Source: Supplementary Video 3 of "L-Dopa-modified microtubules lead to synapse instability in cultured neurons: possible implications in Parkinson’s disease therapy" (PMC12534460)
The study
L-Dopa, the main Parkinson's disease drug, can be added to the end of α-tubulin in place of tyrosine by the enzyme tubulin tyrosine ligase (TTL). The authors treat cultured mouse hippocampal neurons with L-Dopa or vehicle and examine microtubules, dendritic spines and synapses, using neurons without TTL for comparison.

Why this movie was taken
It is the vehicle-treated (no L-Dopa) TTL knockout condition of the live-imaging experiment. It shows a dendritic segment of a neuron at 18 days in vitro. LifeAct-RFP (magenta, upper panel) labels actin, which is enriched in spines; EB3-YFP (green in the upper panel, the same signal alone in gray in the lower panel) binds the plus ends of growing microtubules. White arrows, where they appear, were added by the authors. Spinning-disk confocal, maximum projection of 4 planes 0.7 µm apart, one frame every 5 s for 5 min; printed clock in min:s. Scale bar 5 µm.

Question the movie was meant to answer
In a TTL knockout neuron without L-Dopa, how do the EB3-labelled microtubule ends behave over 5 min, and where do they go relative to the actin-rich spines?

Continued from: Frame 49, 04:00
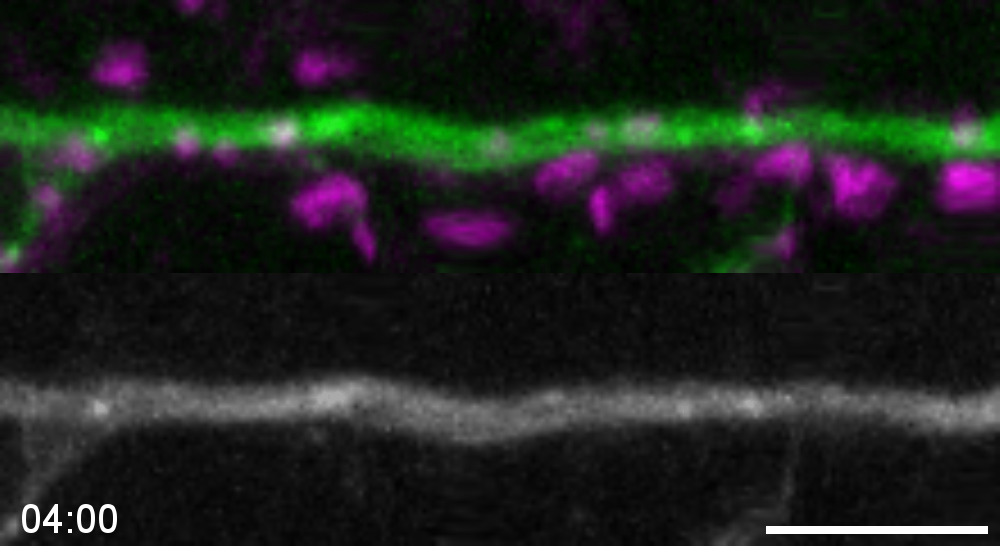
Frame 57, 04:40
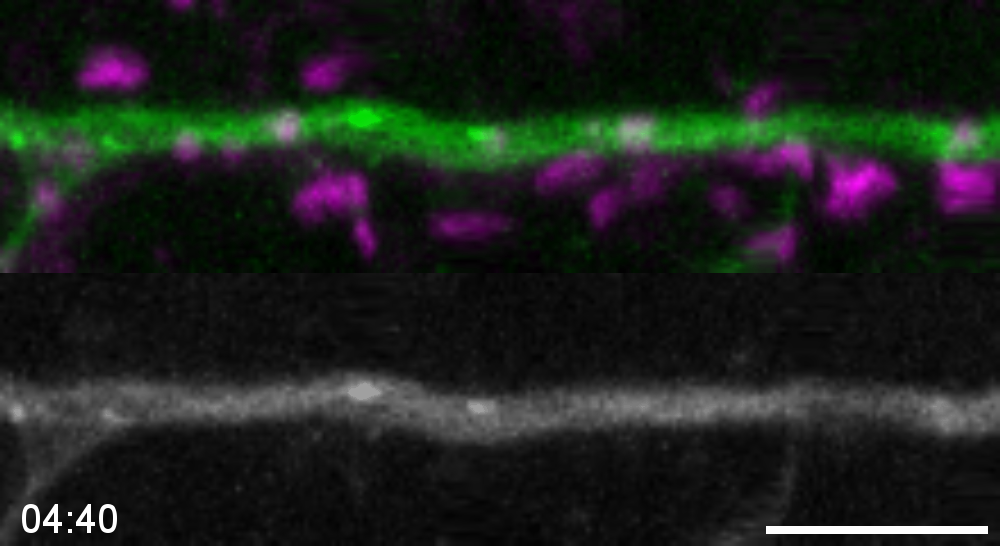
Two microtubules growing toward each other probably pass in the shaft. At 04:05 the away-running comet and the next spot along it are replaced by one bright, elongated EB3 signal between their former positions. At 04:10 two spots lie apart again toward opposite edges, each about where its own steady growth at 0.11 to 0.13 µm/s would place it, and both fade by 04:15. Neighbouring ends of opposite polarity can therefore probably slide by one another in this bundle. Another end grows along the shaft edge toward the side process, covering about 1.8 µm from 04:00 to 04:15 (0.12 µm/s).

EB3 spots then stay sparse through 04:35. Two bright ones appear in mid-shaft at 04:40, with weaker spots near the branch junction and the far end. New growth could produce these, but their joint appearance within 5 s also fits refocusing; one may continue a faint tip seen at 04:25 and 04:30.

At 04:15 a spot bulges from the shaft edge about 1 µm from the visited spine's neck, but it fades by 04:25 without reaching the head. The LifeAct-rich protrusion that strengthened by 04:00 weakens again, while a diffuse LifeAct patch nearer the far end becomes compact. Local actin therefore keeps reorganising without visible EB3 entry.

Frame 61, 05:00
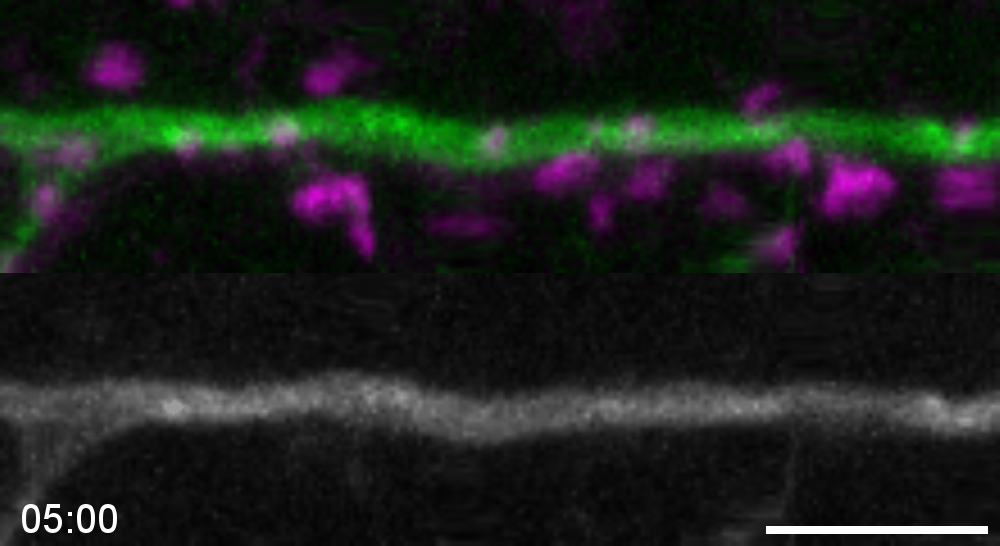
Microtubules keep growing in the shaft to the end of the movie, and none visibly enters a spine in these last 20 s. Of the two bright EB3 spots at 04:40, the one farther from the side process advances about 0.9 µm toward it by 04:50 (roughly 0.1 µm/s) while dimming, then is lost. The other fades almost in place and is lost by 04:50, consistent with a shrinking EB3 cap. Near the far end, a comet probably grows the same way from 04:50, covering about 0.9 µm and slowing by 05:00. A spot nearer the branch junction at 05:00 has no clear predecessor.

At 04:50 a small EB3 spot touches the shaft edge more than 1 µm from the visited spine's neck, but does not advance toward the head. Its finger remains joined to the head.

Over 5 min, then, this TTL-deficient dendrite kept dynamic ends of mixed polarity, most of them growing toward the branch and nearly all confined to the shaft. One spine's neck probably received microtubule ends more than once, most convincingly at 01:25 to 01:50, without clear head entry. One segment cannot establish how loss of TTL changes that frequency.

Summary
Dendritic microtubules run along the shaft, and spines are built mainly on actin. EB3 reports only growing plus ends, so its loss means paused growth, catastrophe or an end leaving focus. In this TTL-deficient dendrite, plus ends grew throughout the 5 min, mostly at 0.06–0.18 µm/s. Polarity was mixed: most comets ran toward the branch that joins the shaft, while a minority ran the other way, probably from 00:25 and clearly from 01:00. Comets also climbed out of the side process. They dimmed around 00:40 and 02:00–02:10, but several kept their tracks, so focus shifts probably contributed; they were sparse at 04:20–04:35.

Most ends passed spine bases. One hooked spine probably received ends in its neck more than once. A brief spot lay at the neck base at 00:55–01:00. The clearest visit, and the one the authors' arrowheads mark, emerged at 01:25, reached the near edge of the LifeAct-rich head by 01:35–01:45 and was gone by 01:55. Spots returned at 03:10 and 03:20, then weakly and intermittently until 03:45. None clearly entered the head. Spines mostly kept their places while their actin remodelled, with or without visible EB3.

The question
Partly answered. Without TTL or L-Dopa, plus ends remain dynamic, grow in both directions and stay mostly in the shaft. One spine's neck was probably visited for about 25 s (01:25–01:50), with growth stalling before the head, and perhaps briefly at 00:55 and on and off at 03:10–03:45. The best evidence is 01:35–01:45 for the visit, 03:10 and 03:20 for the return, and 01:00–01:15 for a comet growing away from the branch. Entry over the shaft-level LifeAct patches cannot be judged in projection, no spot's path from the shaft was seen, and 5 s sampling can miss brief visits. One segment gives no entry frequency and cannot show what losing TTL or adding L-Dopa changes.

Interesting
1. All the neck visits involved the same spine, whose neck also held a faint standing EB3 signal, beside a shaft LifeAct patch where EB3 often brightened. Local actin, a stable track or simply a wide, in-focus neck might favour capture or detection. Low confidence, since few events could be chance. Map entries over longer movies of many spines, then depolymerise actin locally.

2. The clearest end stalled at the edge of the LifeAct-rich head and advanced at only about 0.03 µm/s. Dense actin may block growth, or the neck may tilt out of plane. Moderate confidence in the stall, low in its cause. Use faster volumetric imaging with a membrane marker and a microtubule-lattice label, before and after latrunculin.

3. The visited spine's LifeAct bridge to its finger weakened and strengthened both before and after the 01:25 visit, and a different spine with no visible EB3 entry did the same. Its actin may therefore cycle independently of microtubules. Moderate confidence in the LifeAct changes, low in independence; the membrane is unseen. Add a membrane label and compare cycling under low-dose nocodazole.

